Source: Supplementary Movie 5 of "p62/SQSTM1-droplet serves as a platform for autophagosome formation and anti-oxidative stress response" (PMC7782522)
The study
The authors examine the properties of p62-positive structures in cells, how they relate to autophagy (delivery of cell material to lysosomes for degradation), and what they do in the cell and in mouse liver. p62 is an adaptor protein that binds ubiquitin.

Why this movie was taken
It follows p62 structures after stress in cells lacking Atg7, a gene essential for autophagy; a companion movie (Movie 4) shows cells with Atg7. The cells are mouse embryonic fibroblasts, Atg7-/-; p62-GFP KI/+, in which p62 with GFP at its C-terminus is driven by the endogenous p62 regulatory elements. They were exposed to sodium arsenite (As[III]), which was then removed before filming; dose and exposure time for this movie are not stated. Single greyscale panel; bright signal is taken to be p62-GFP. The printed clock runs from 0 m to 11 h 59 m, about 2 min per distinct image (inferred). Scale bar 20 µm.

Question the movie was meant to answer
What happens to the number, size, brightness and position of p62-GFP structures over about 12 h after arsenite removal when Atg7 is absent?

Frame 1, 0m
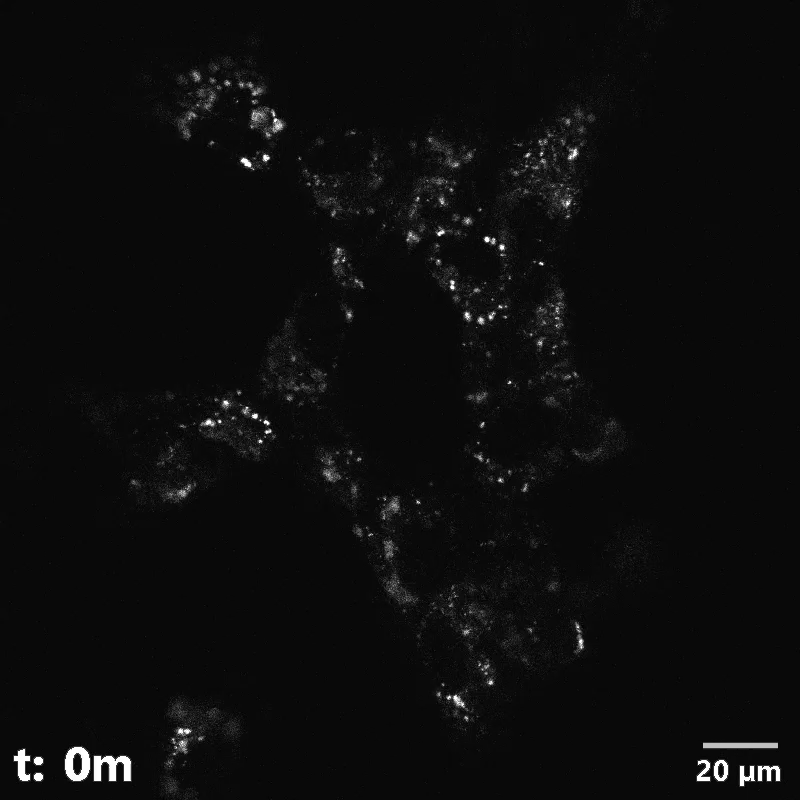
These fibroblasts carry p62-GFP expressed from the endogenous regulatory elements, so the signal reports both how much p62 each cell holds and where it gathers. From other work, p62 self-assembles through its PB1 domain and binds ubiquitin through its UBA domain; with polyubiquitinated proteins it condenses into liquid-like bodies that also capture KEAP1, which frees NRF2 to drive antioxidant genes and p62 itself. Normally LC3-family proteins on growing autophagosomes bind p62 and carry these bodies to lysosomes. Atg7 is the E1-like enzyme that lets LC3 be attached to membrane lipid, so these cells lack that main exit. Arsenite attacks protein thiols, causing oxidative stress and misfolded, ubiquitinated protein. The movie asks whether the bodies persist, grow, fuse or disperse once arsenite is gone.

At the start, p62 is already assembled in many small puncta over a weak, hazy cytoplasmic pool. Several cells hold brighter bodies in arcs around dark, oval areas that are probably nuclei, while neighbours have only fine specks, so the load differs from cell to cell. Some of these bodies probably predate the arsenite, because p62 accumulates in autophagy-deficient cells even without stress; with no pre-treatment frame, the two sources cannot be separated.

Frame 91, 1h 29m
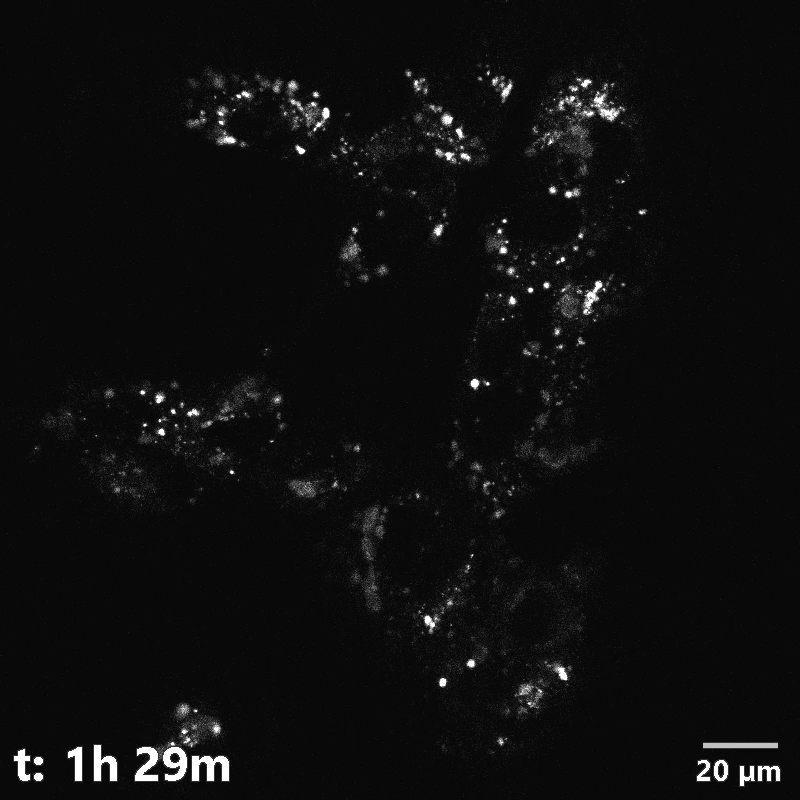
With arsenite gone, p62 keeps gathering into larger, brighter bodies instead of clearing. Countable bodies do not become fewer, but bright ones roughly double and their total area nearly triples, most clearly in the upper cells, while neighbours lower in the group stay dim. One conspicuous round body beside the central cell-free gap brightens within the first 20 min and is still there at 1h 29m, so at least some bodies are long-lived.

Because existing bodies brighten without a matching loss of number, recruitment of p62 from the cytoplasm and new p62, probably made under NRF2, explain the growth better than coalescence alone, although some small bodies could merge unseen. Rounded shapes fit liquid-like condensates but do not prove it. Focus shifts could brighten individual bodies, but hardly explain a steady rise in so many cells.

The bodies travel with their cells, which shift and change shape and so remain motile. In the companion film of cells with Atg7, bright bodies also increase modestly during the first hour and some persist at this time. Early assembly therefore does not depend on losing Atg7; what matters is whether the bodies are later removed.

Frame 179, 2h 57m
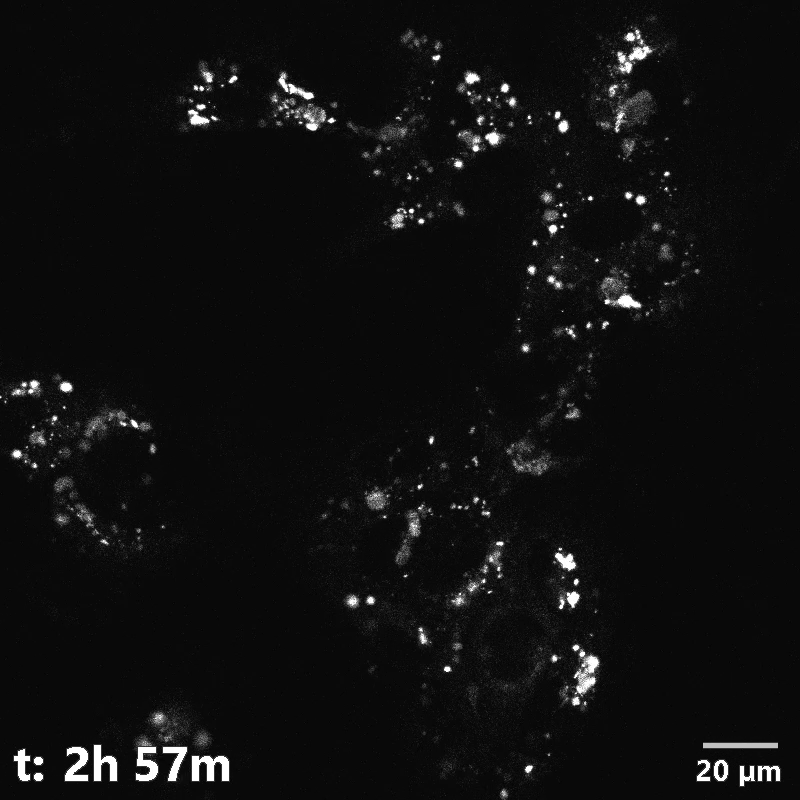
The Atg7-deficient cells are still consolidating p62 rather than clearing it. The bodies become coarser and brighter, and many crowd into compact groups, as in the upper cells. The lower cells, dim earlier, now join in: one builds two dense clusters along its outer side, progressively from about 1h 43 min. Uneven timing probably reflects differences in p62 supply and ubiquitinated cargo, although cells rounding into focus could contribute.

Crowding without complete merging into one sphere suggests that many bodies touch or are carried together while resisting fusion, perhaps because they have gelled. Larger, weaker masses several micrometres wide sit beside intense bodies, so p62 packing probably differs between structures. They are not static: a column of weak lumps along one nucleus in the lower group draws in from about 27 to 17 µm between 1h 59m and 2h 57m while brightening slightly. Its lumps are probably adhering and compacting, although the turning cell could foreshorten it. These masses may be older aggregates predating arsenite.

The round body beside the gap persists throughout. Meanwhile, the left-hand cells migrate away from the group, carrying their bodies with them, so this load has not stopped movement.

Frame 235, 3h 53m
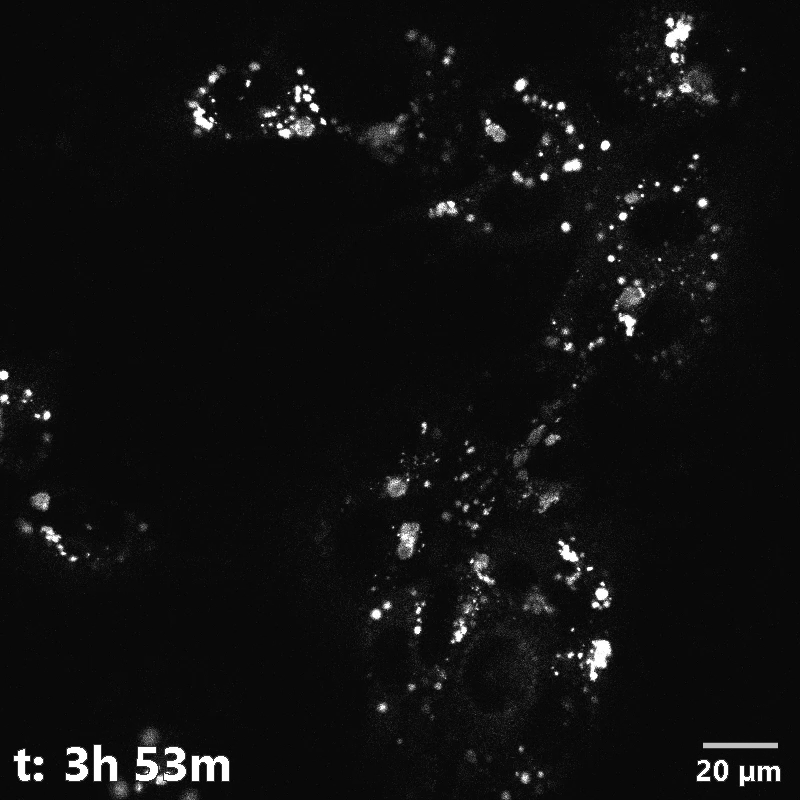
The Atg7-deficient cells still hold their p62 load, now mostly as fewer, rounder and more separate bodies in the upper cells, where fine specks have thinned out. In two of these cells the bodies line up around dark, probably nuclear areas, suggesting they are carried or pushed aside as the cell changes shape. Coalescence and growth at the expense of the smaller bodies are both plausible, though focus may contribute.

One pair in the right-hand cell is informative: a weak, rounded mass and an intense irregular body stay side by side for nearly an hour. The intense body swings round its partner but neither rounds up nor mixes with it, which favours a gelled or solid interior over a freely flowing liquid there. In the lower group, an elongated mass shortens and thickens, and an outer cluster becomes more compact, so some assemblies can still rearrange.

The left-hand cells are leaving the field, so their falling count is not clearance.

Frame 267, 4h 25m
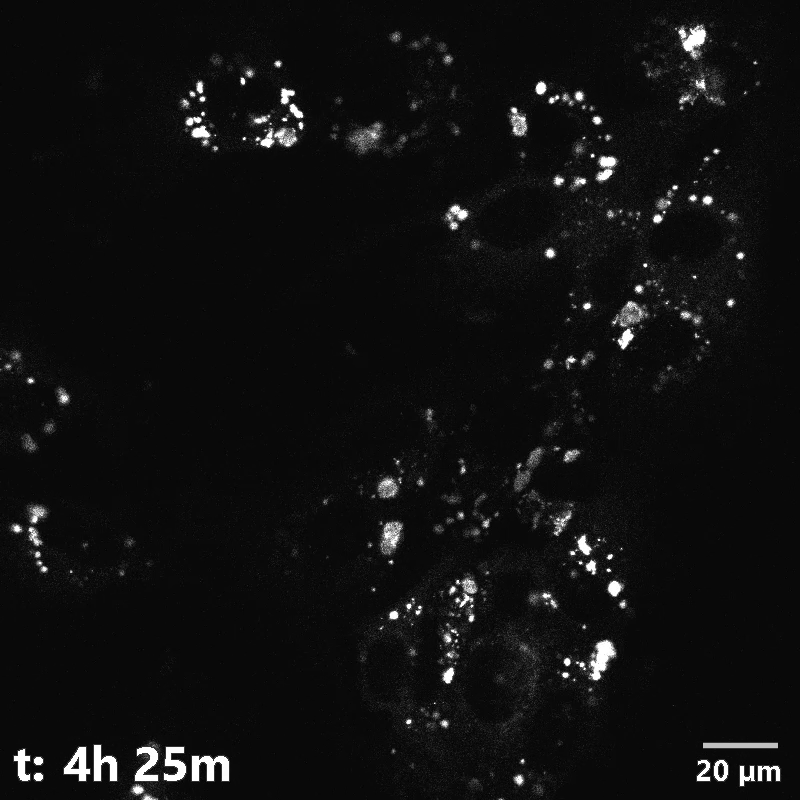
The Atg7-deficient cells are now mainly holding and repositioning their p62 bodies, with no clear sign of clearance or a new burst of assembly. In the upper cells, bodies spread into fuller arcs around dark, probably nuclear areas as the cells change shape. In the lower group, a column of bodies stays squeezed between two such areas, so available cytoplasm probably sets much of their position.

Contact still does not lead to merging. Below the upper cells, a short row of bodies gathers into a tight clump in which individual round bodies remain distinct. The weak-and-intense pair in the right-hand cell also stays unmixed, as do two weak, elongated masses touching in the lower group. This strengthens the case for gelled interiors or coats that resist fusion, although contacts could be only apparent in one optical plane.

One correction: the left-hand cells are no longer steadily leaving, as the upper one edges back into the field.

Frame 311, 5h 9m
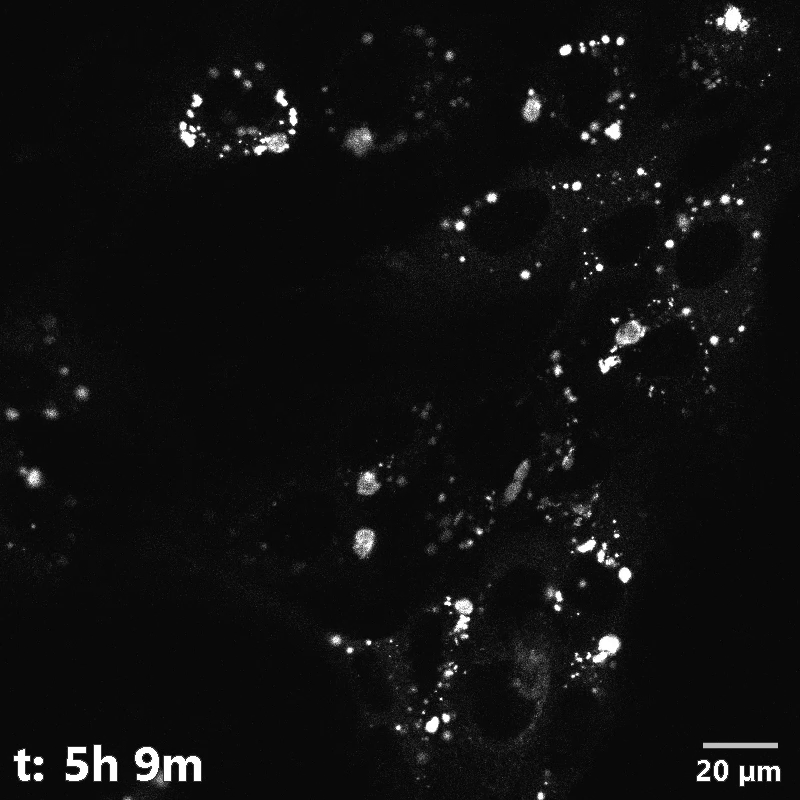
The Atg7-deficient cells keep their p62 load while recovering a spread shape. Faint cytoplasm now flattens out over much of the formerly empty gap, and the area with detectable cytoplasm has about doubled since 0m. Brightening cytoplasmic p62 could exaggerate this, but new thin sheets and clear nuclear outlines support real spreading. The cells were probably retracted by arsenite, and bodies are now pulled about as the cytoplasm thins.

The bodies differ in how they behave on contact. Beside the upper cells, the tight clump loosens within minutes and its round bodies string out along a dark, probably nuclear area, so they had been only adhering or crowded together. In the right-hand cell, the intense body draws slightly away from its weaker partner, also unmixed.

Other assemblies do consolidate. The two weak masses in the lower group, still distinct at 4h 25m, join end to end at about 4h 50m into one rod some 13 µm long and 3 µm wide. It does not round up over the next 20 min, which suggests a viscous or gelled interior. The outer cluster there changes from an elongated mass to a rounded body with a short tail, suggesting coalescence or tight packing, though saturated signal hides internal boundaries.

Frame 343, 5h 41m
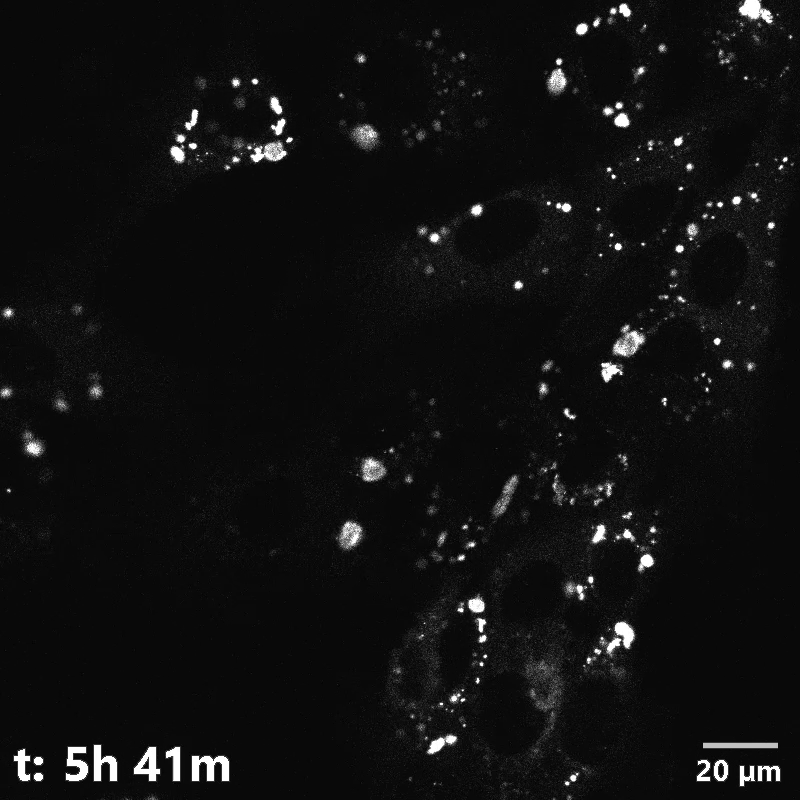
The Atg7-deficient cells still show no net loss of p62 bodies; cell movement now does most to rearrange them. In the lower group, the outermost cell pulls in a pointed extension by roughly 15 µm, fastest between about 5h 25m and 5h 31m. The bodies at its tip are swept back with the edge, which suggests passive carriage by the retracting cytoplasm and probably reflects actomyosin contraction after adhesion is lost. Two of them touch or overlap beforehand, but separate spots line the edge afterwards, so lasting fusion is not supported. Their later fading could be defocus.

Next to this cell's probable nucleus, a crowded column thins into a near single file, again showing that clustering is reversible. By contrast, the weak rod loses its two-lobed outline yet stays rod-shaped about 50 min after it formed. Its halves have probably joined or aligned, while a viscous or gelled interior resists rounding. The weak-and-intense pair in the right-hand cell also remains unmixed.

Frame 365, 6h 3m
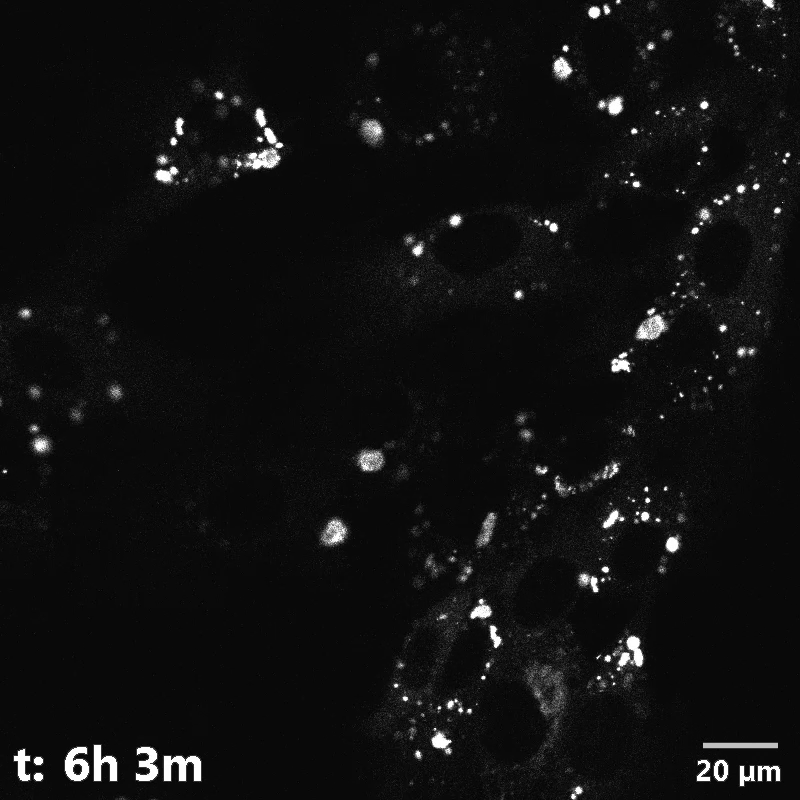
The Atg7-deficient cells still retain their p62 load, but two assemblies now come apart, showing that prolonged contact had not fused them. In the right-hand cell, the weak mass and the irregular intense body separate, mostly after about 5h 55m, from roughly 9 to 13 µm between centres. In the lower group, the outer cluster resolves from about 5h 51m into a round body and several elongated pieces. That corrects the earlier suggestion of coalescence: much of this cluster was probably tightly packed, with saturated signal masking its boundaries.

The upper cell of this group carries a small curved body and a fainter pair the same way by some 13–17 µm, fastest around 5h 55m–5h 59m. Their shared direction favours bulk cytoplasmic movement over independent motor transport. Meanwhile, ragged weak patches are drawn into a narrow arc along its probable nucleus.

The weak rod appears shorter but stays elongated, consistent with very slow relaxation or simply tilting.

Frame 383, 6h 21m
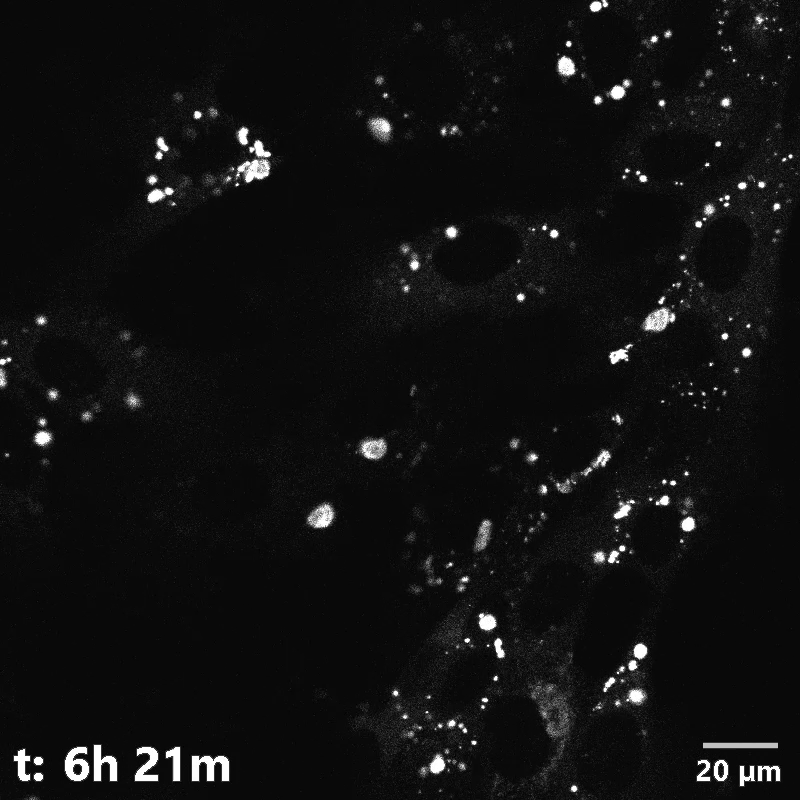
The Atg7-deficient cells still retain their p62 load, and the weak rod in the lower group gives the best sign so far of slow, viscous behaviour. It keeps shortening, to about 9 µm, against nearly 13 µm when its halves had joined and lost their boundary, and the signal collected from it does not fall. A cohesive condensate with high internal viscosity would draw in this way; tilting remains possible.

Other rounding is less telling. Nearer the group's centre, a lobed body becomes nearly spherical by about 6h 9m, but a small body that had been pressed to its side comes away at 6h 5m–6h 7m. It therefore rounded mainly by losing a clinging neighbour rather than by surface tension. In the outer cluster, the elongated pieces draw into one compact, roughly round spot by 6h 19m; saturation cannot show whether they have fused. It moves away from its round neighbour, from roughly 4–5 to 12 µm between centres, as smaller bodies string out along a dark, probably nuclear area.

The intense body in the right-hand cell stays irregular, so these cells probably hold both slowly flowing condensates and stiffer assemblies, perhaps differing in age or ubiquitinated cargo.

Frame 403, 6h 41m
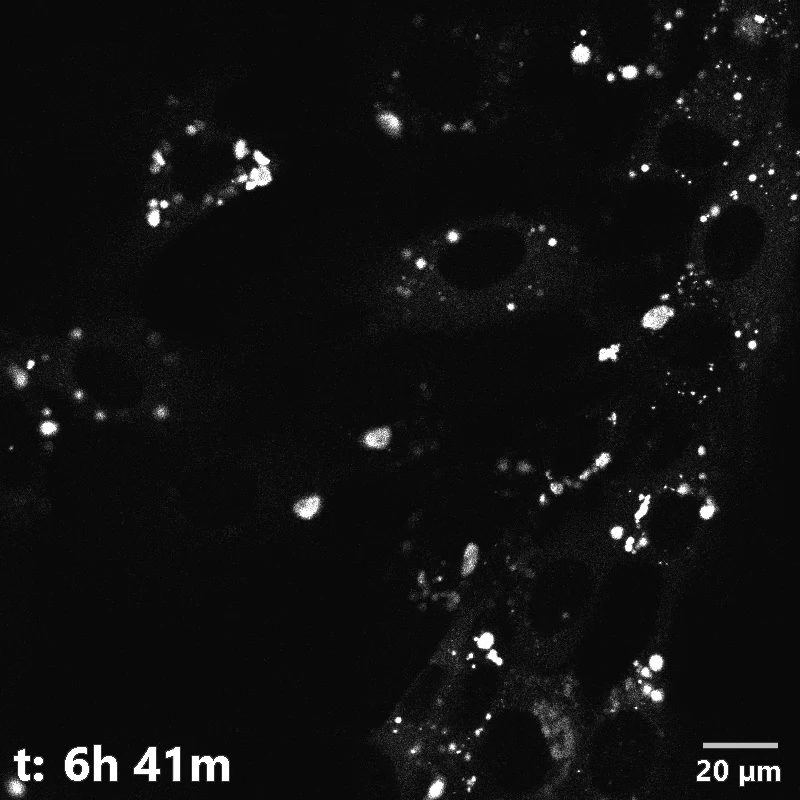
The Atg7-deficient cells still keep their p62 load, and their bodies divide further into those that hold a round shape and those that deform. Beside one probable nucleus in the lower group, an irregular cluster draws out from about 6h 27m into a strand roughly 8 µm long. It lies along the nuclear edge as that cell shifts, so squeezed cytoplasm probably pulls it out. Saturation hides whether it is one body or a file. The narrow weak arc nearby resolves into a string of beads, consistent with several small bodies lining up rather than one filament.

The near-spherical body at the group's centre stays round, even as a neighbouring elongated one closes in to touch it without merging. The weak rod moves some 7 µm and holds at about 9 µm long while becoming slightly broader, from about 3.0 to 3.4 µm. Broadening fits slow relaxation better than a stiff interior.

In the outer cluster, the compact lower body resolves again into touching pieces by about 6h 29m, so it had been tightly packed rather than fused.

Meanwhile, the left-hand cell moves back into the field, its probable nucleus advancing about 11 µm with most bodies following.

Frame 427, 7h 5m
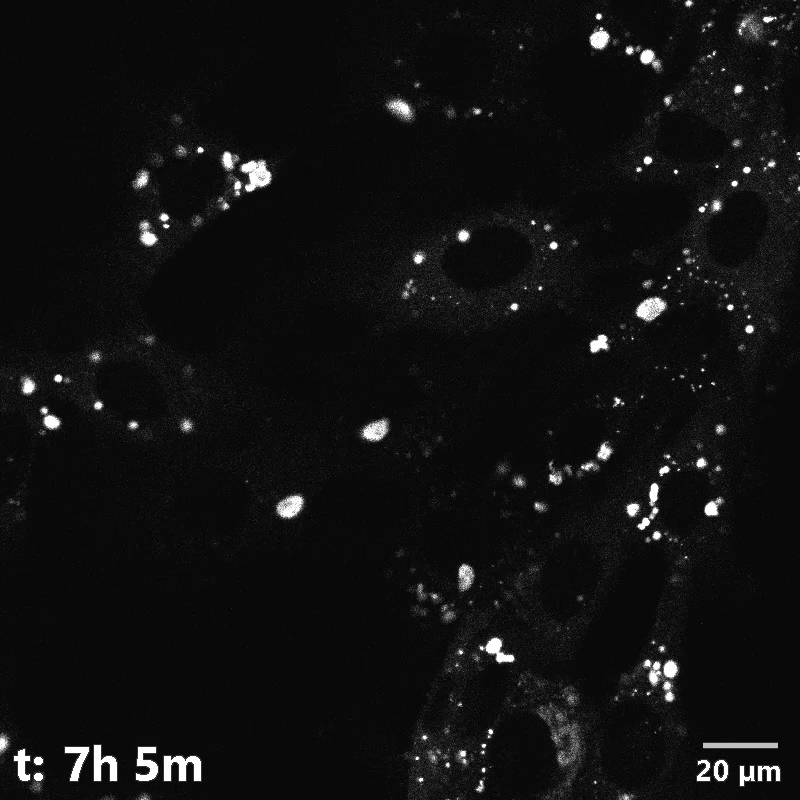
The Atg7-deficient cells still show no clear clearance of p62, but the drawn-out strand in the lower group now recoils. By about 6h 49m it shortens into a compact rod roughly 5 µm long, and small bodies line up with it along the probable nucleus. A deformable body relaxing once pulling eases would do this, as would pieces coming apart; saturation prevents choosing.

The weak rod shortens steadily from about 9 to 7 µm while widening from about 3.4 to 3.8 µm and brightening, with no loss of signal. Shortening together with widening is what slow viscous relaxation of one joined mass should produce, and tilting alone explains it less well. By contrast, the elongated body touching the near-spherical one swings round it over 20 minutes without merging, and the outer cluster separates further into distinct pieces.

The left-hand cell's probable nucleus advances another 7 µm or so with its bodies, while the lowest cell retracts its outer edge by about 8 µm. A bright body there disappears beside the field's border, so its loss cannot be counted as degradation.

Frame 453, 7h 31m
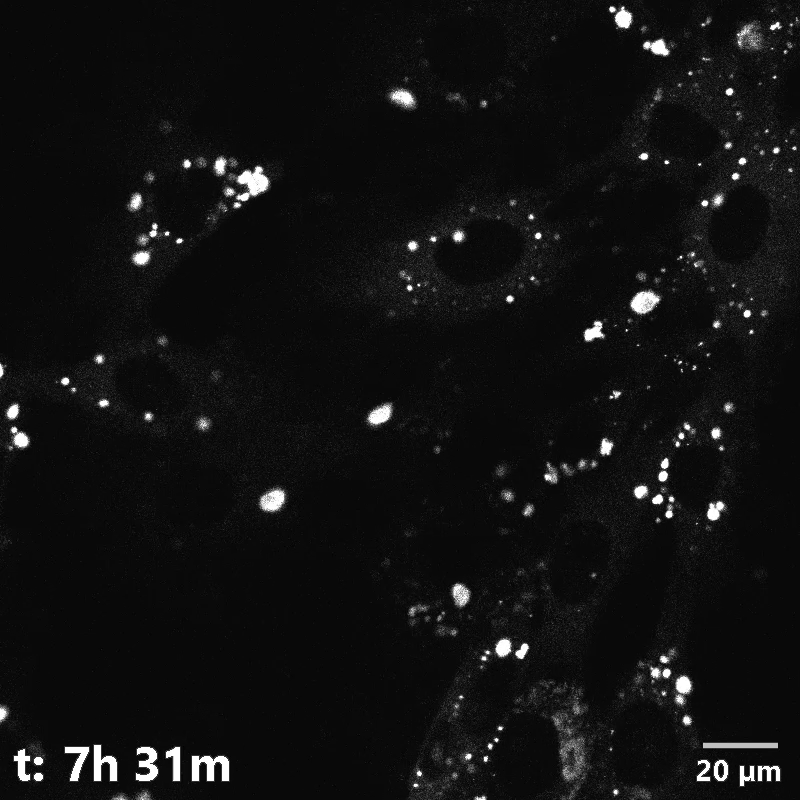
The Atg7-deficient cells still keep their p62 load, while two more assemblies come apart. Beside the probable nucleus in the lower group, the recoiled rod holds until about 7h 19m, then resolves into two round bodies that separate further by 7h 31m. It was therefore either two adhering bodies hidden by saturation or a stretched fluid body that pinched in two; the first is simpler, and weakens the earlier relaxing-strand reading. Nearby, the elongated body slides off the near-spherical one after roughly 45 minutes of contact without merging. The outer cluster also loosens, as the cytoplasm around it probably shifts.

The weak rod now looks more oval, shorter and slightly broader, which favours slow viscous relaxation over mere shortening, although tilting remains possible.

The left-hand cell's probable nucleus advances another 6 µm or so with nearby bodies, but the outermost bodies move 8–10 µm the opposite way. They probably belong to a neighbouring cell or a stretching tail, so not all were following that nucleus.

